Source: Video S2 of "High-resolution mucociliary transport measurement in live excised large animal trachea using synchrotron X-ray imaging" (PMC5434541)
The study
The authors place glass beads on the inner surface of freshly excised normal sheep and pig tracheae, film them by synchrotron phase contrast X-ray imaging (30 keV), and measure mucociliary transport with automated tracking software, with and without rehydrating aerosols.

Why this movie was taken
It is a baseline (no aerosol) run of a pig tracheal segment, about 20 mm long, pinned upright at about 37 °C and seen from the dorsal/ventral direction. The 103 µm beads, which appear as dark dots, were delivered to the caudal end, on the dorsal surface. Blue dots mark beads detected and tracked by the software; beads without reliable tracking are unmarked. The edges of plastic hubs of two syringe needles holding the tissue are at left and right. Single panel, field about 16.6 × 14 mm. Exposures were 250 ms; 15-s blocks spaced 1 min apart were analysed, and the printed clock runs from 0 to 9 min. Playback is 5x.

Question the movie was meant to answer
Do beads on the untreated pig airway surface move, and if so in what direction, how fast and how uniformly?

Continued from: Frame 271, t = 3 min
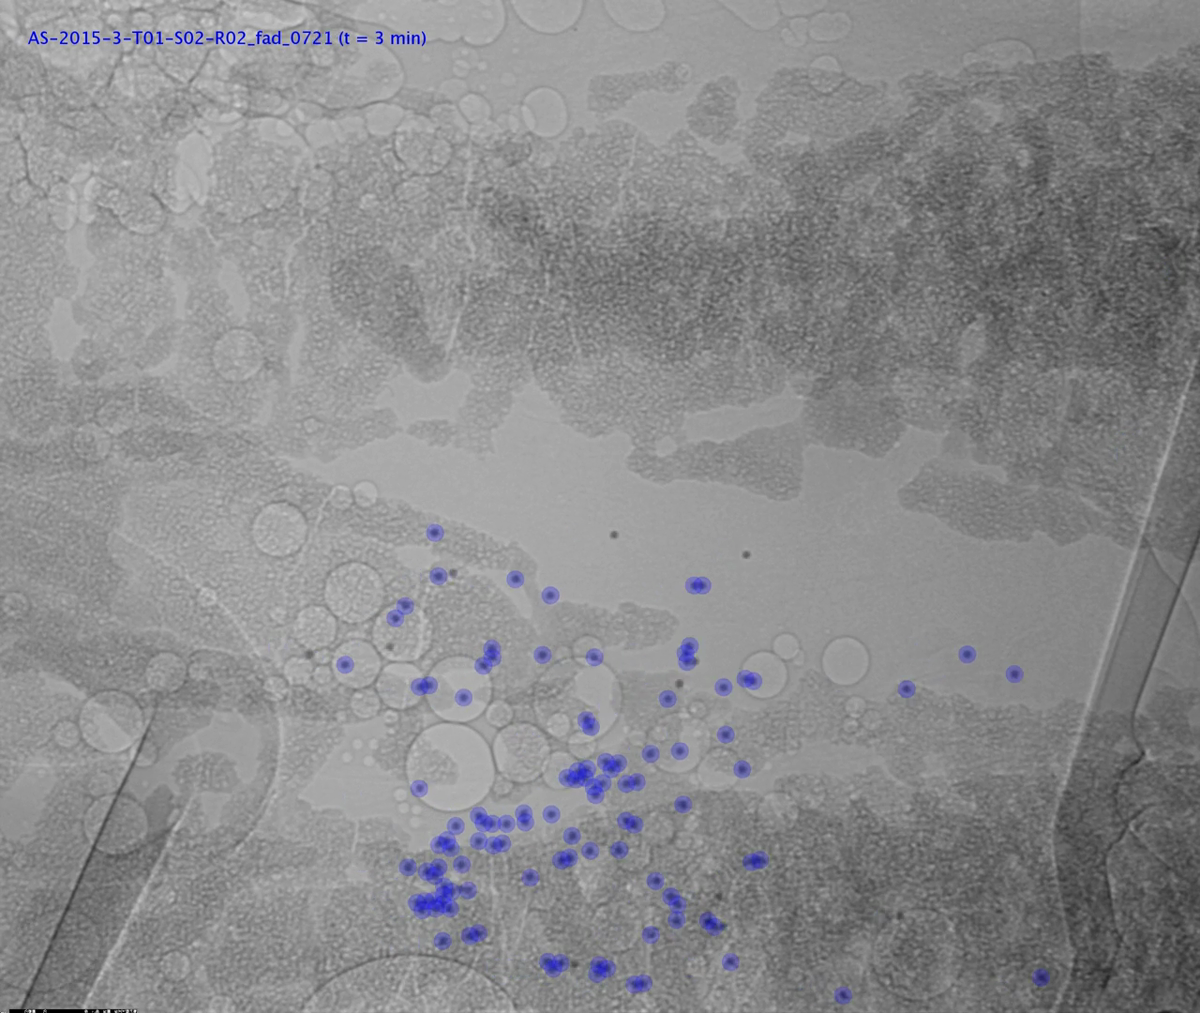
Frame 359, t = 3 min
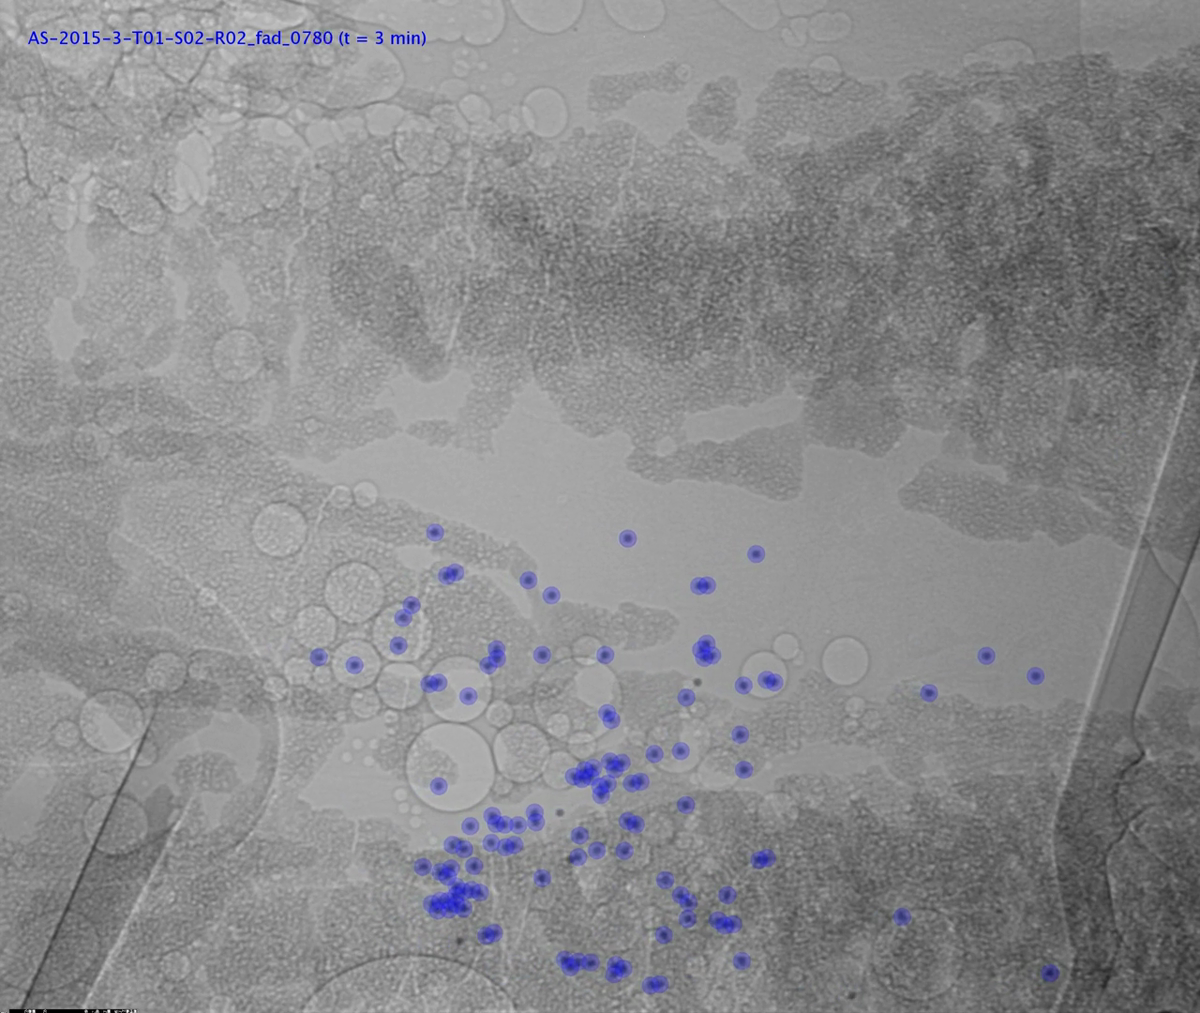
The cilia keep clearing the load in belts, and more of it has joined in: 68 of about 120 beads move faster than in the block a minute earlier and 21 slower, and typical speed reaches about 0.65 mm/min. Over about 15 s by frame number, the three leading beads gain roughly 0.27-0.32 mm (1.1-1.3 mm/min), so that tract has held its speed for more than a minute. The swarm's rear and lower clumps make about 0.2 mm (0.7-0.9 mm/min), whereas the large clump at its centre creeps only about 0.08 mm. Rear clumps are therefore closing on it, probably because sticky, crowded mucus there resists the cilia.

Some singles stay fixed among moving beads, consistent with anchoring. One lower single that had kept about 0.5 mm/min now nearly stops at the rim of a stationary bubble outline, about 1.3 mm across, which probably blocks its path. Paths also tilt both ways: one leader slants slightly downward, while a small clump just above the central one and a bead by the far hub drift upward. That weakens gravity as the main steering force and favours local ciliary alignment or surface curvature.

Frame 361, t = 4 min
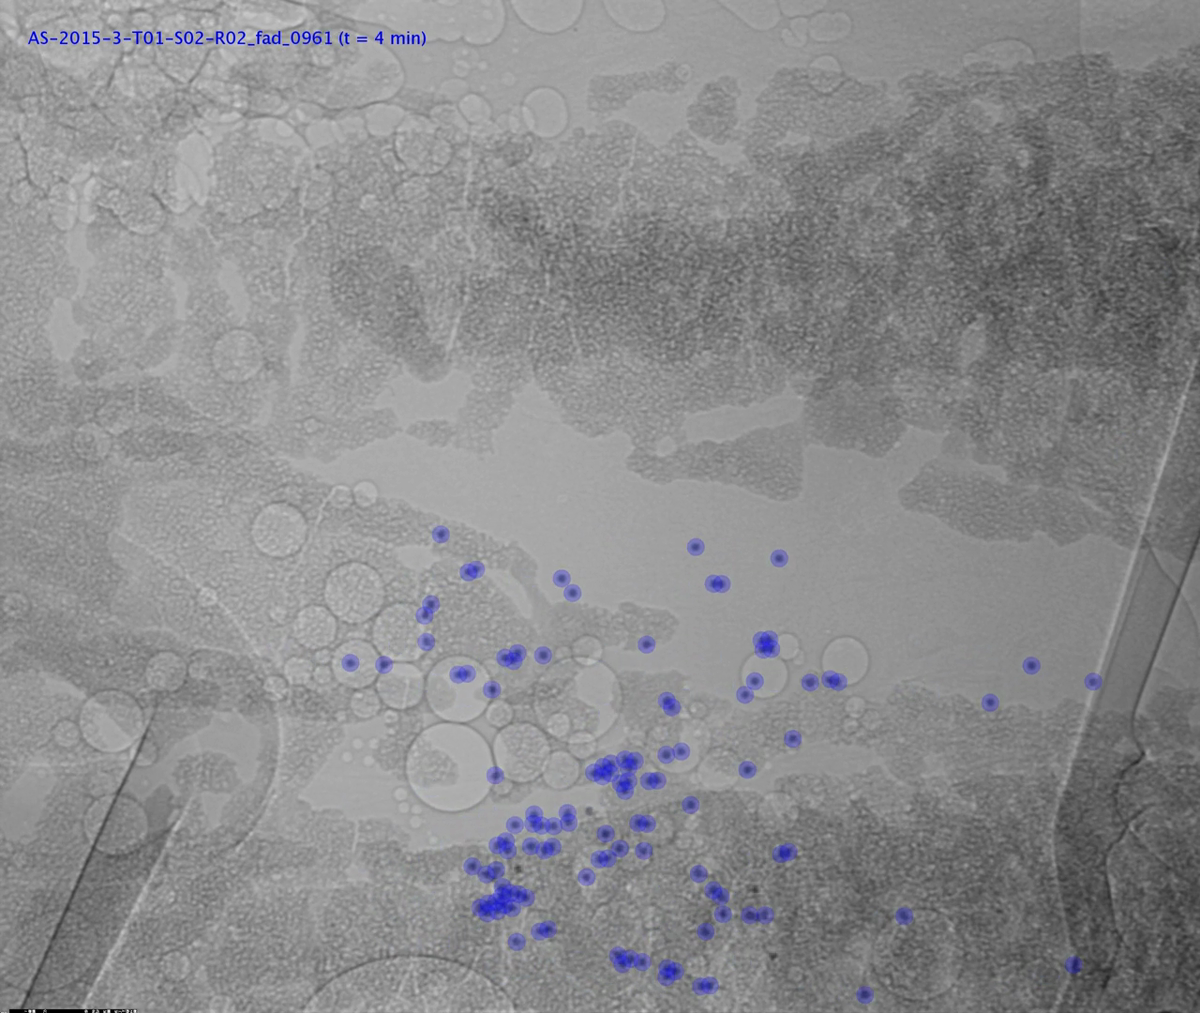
The cilia are sustaining clearance four minutes into the run, with no sign of surface-wide fading. Over about 45 s by frame number, the three leading beads gain roughly 0.85, 0.8 and 0.65 mm (0.8-1.1 mm/min), slightly slower as they near the far hub, while the rear and lower clumps hold 0.9 mm/min. A tight cluster in mid-segment advances at about 1.1 mm/min with several neighbours, so large aggregates can move as fast as single beads. That weakens clump size as the main cause of slowness; the central clump gains only 0.3 mm, probably because of its local mucus or epithelium.

Transport still changes sharply over short distances. One bead ahead of the swarm advances about 0.7 mm, while another, originally 0.5 mm from it, barely moves. Elsewhere, a slow bead halves its gap to a fixed one. Anchoring or weak mucus coupling at the holdouts probably explains both, with transport continuing around them.

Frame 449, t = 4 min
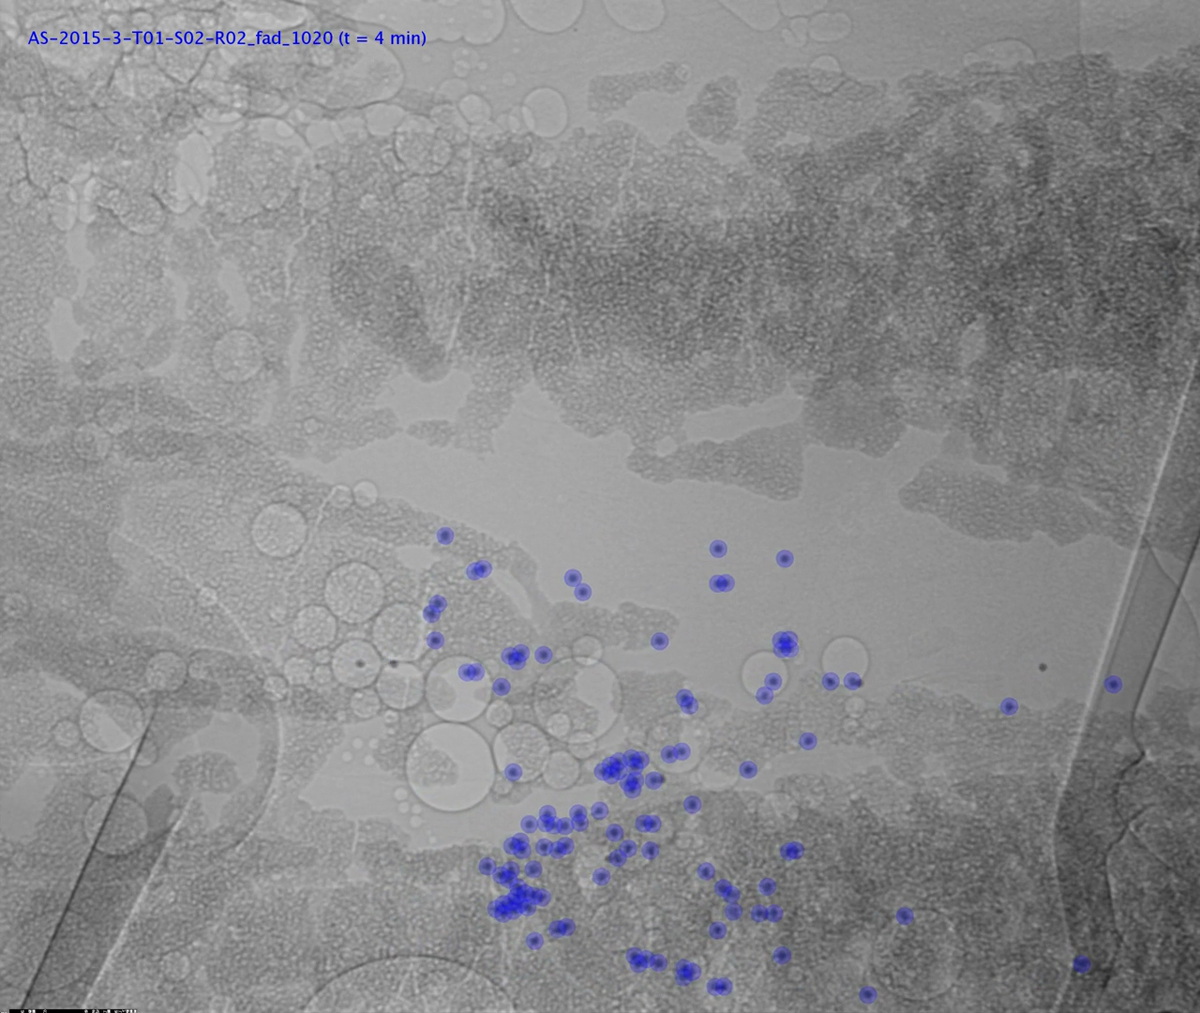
The cilia are now driving a broad, coherent belt through mid-segment. Over about 15 s, the tight cluster and beads within roughly a millimetre of it each gain about 0.25-0.28 mm (1.0-1.1 mm/min) with nearly constant spacing, consistent with one cohesive mucus patch over coordinated cilia. Higher on the wall, a single bead gains about 0.3 mm and draws level with a pair half a millimetre away that gains only 0.06 mm. The mucus there must shear or slip, unless the beads lie on opposite walls.

Two of the three leaders hold about 1.1 mm/min, one of them across the hub's projected outline, while the third falls to roughly 0.7. That revises my note of slowing near the hub: it is bead-specific, and weakens a pinned-end explanation. Rear clumps keep 0.9 mm/min, and the central clump creeps at about 0.3-0.5, still the bottleneck. Several singles remain fixed, probably anchored.

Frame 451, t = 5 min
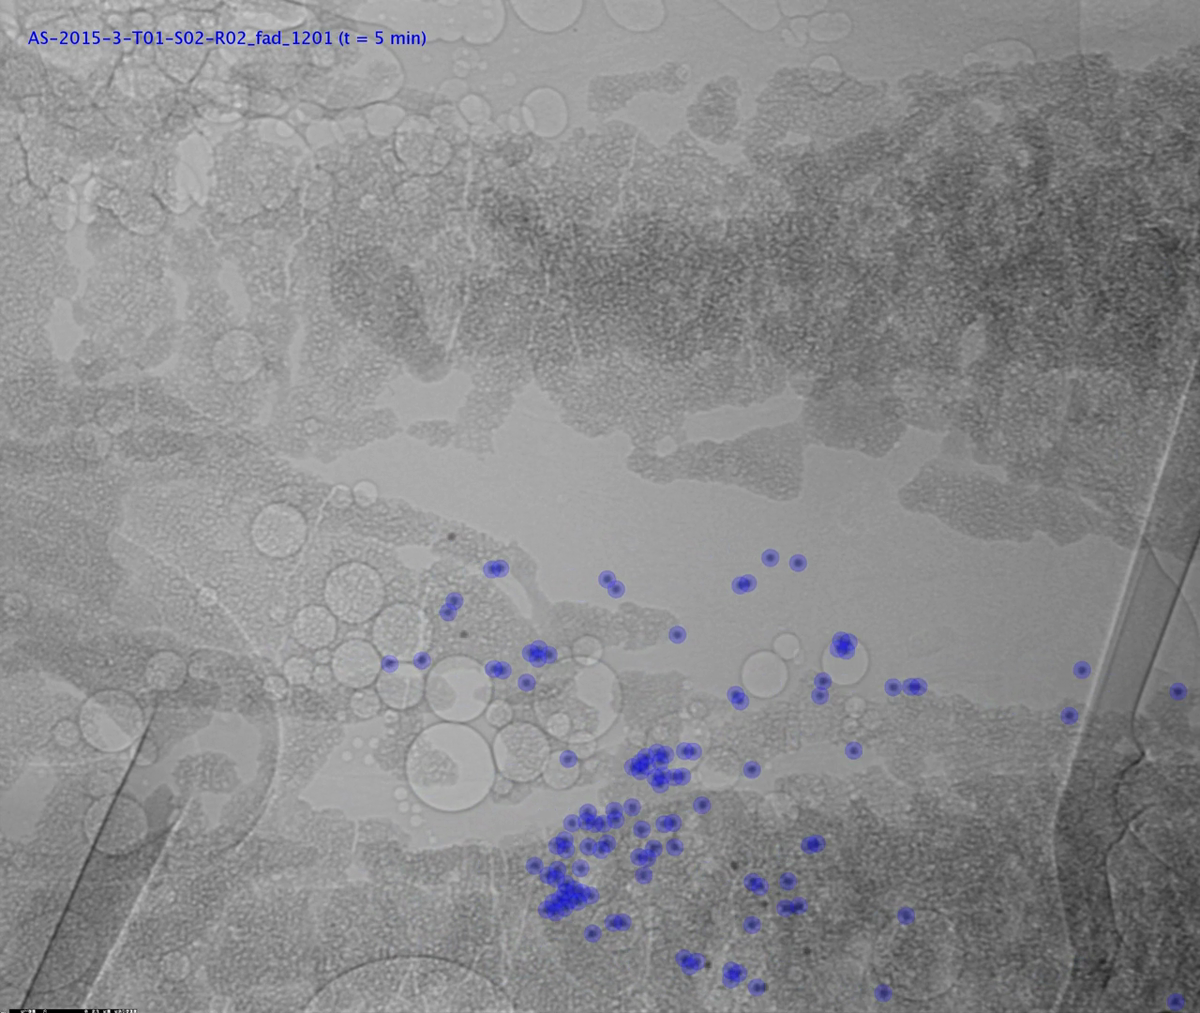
The cilia are still carrying the mid-segment belt at full pace five minutes in. Over about 45 s by frame number, the tight cluster gains 0.8 mm (1.1 mm/min) and the beads just ahead of it keep step, as expected for a cohesive mucus patch. Two leaders make 1.1-1.2 mm/min; the third stays near 0.7.

Mucus outside the belt still slips. The fast bead higher on the wall gains 0.7 mm and passes the pair it had drawn level with (0.3 mm), closing on a bead ahead that moves only 0.2 mm. Elsewhere a small clump gathers up a slower single.

Rear clumps hold about 0.9 mm/min and compress the swarm further, although the central clump has edged up to about 0.5 mm/min, so its mucus yields rather than being anchored. Two singles remain essentially fixed. Several untracked beads also advance about 0.4 mm, so lost marks do not identify the stuck ones.

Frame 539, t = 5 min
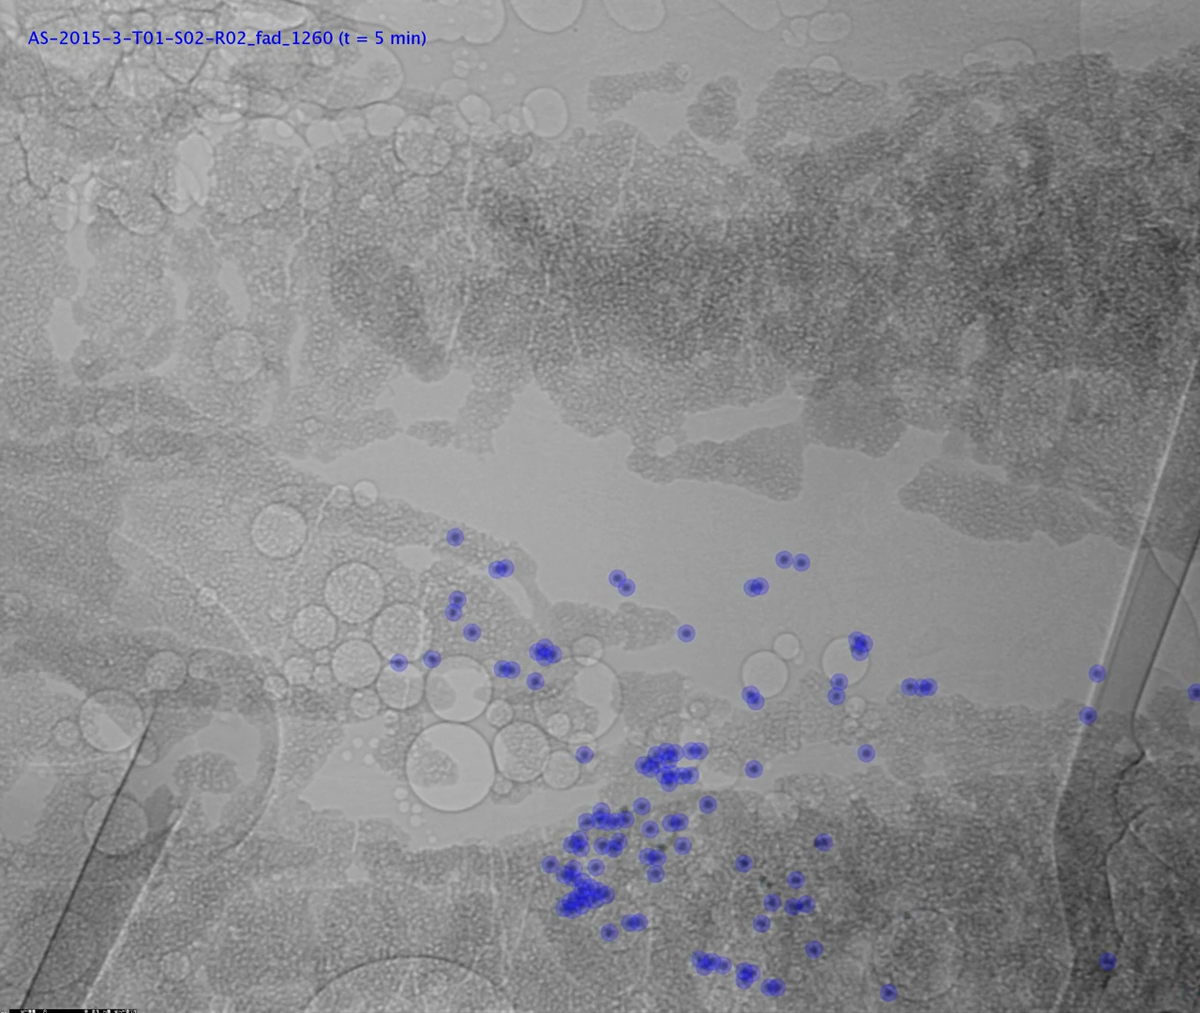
The cilia keep the mid-segment belt moving, with little change over these roughly 15 s. The tight cluster gains about 0.22 mm and its neighbours 0.22-0.23 mm (about 0.9 mm/min). That is slightly below the earlier 1.1 mm/min, but over so short a block the difference is close to measuring error and does not show ciliary fading. The leaders near the far hub still make 0.9-1.1 mm/min.

Mucus coupling is changing higher on the wall: the formerly slow pair now gains about 0.17 mm (0.7 mm/min), nearly matching the single bead that overtook it, so slow beads can recover, probably as their mucus loosens or they reach better-coupled epithelium. The next bead ahead gains only 0.05 mm, so the gap behind it closes from about 0.4 to 0.25 mm.

Rear clumps hold 0.8-0.9 mm/min while the central clump makes 0.4-0.6, so the swarm keeps compressing. A single just ahead of the central clump remains essentially fixed, probably by adhesion.

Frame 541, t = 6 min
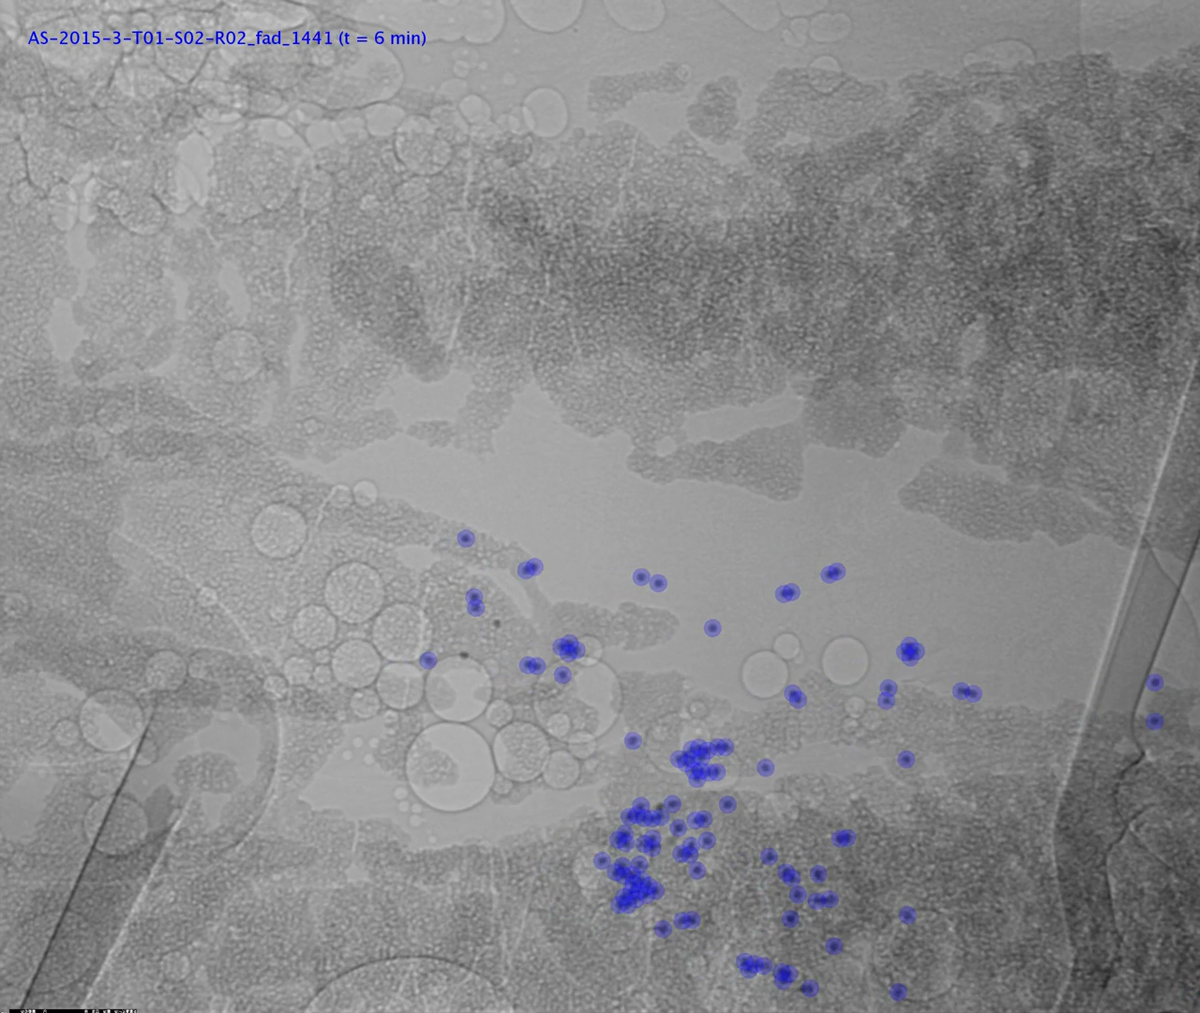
The cilia are still clearing the surface six minutes in, with speeds converging as several held-up beads speed up. Over about 45 s by frame number, the tight cluster and beads just ahead of it gain roughly 0.7 mm (about 0.95 mm/min). The step down from 1.1 is no larger than the belt's variation between blocks, so it does not show a change in ciliary drive. Two leaders, now over the far hub's outline, still make 1.1-1.25, rear clumps hold 0.9-1.0, and the central clump reaches about 0.6.

Higher on the wall, the bead that had been lagging gains about 0.5 mm as the one behind closes nearly to contact, probably through loosening mucus or better ciliary coupling. The single ahead of the central clump, which I called essentially fixed, advances about 0.17 mm before the clump reaches it, so its adhesion can yield. Nearby, a two-bead group spreads from about 0.16 to 0.26 mm, showing that mucus stretches or slips as well as compresses.

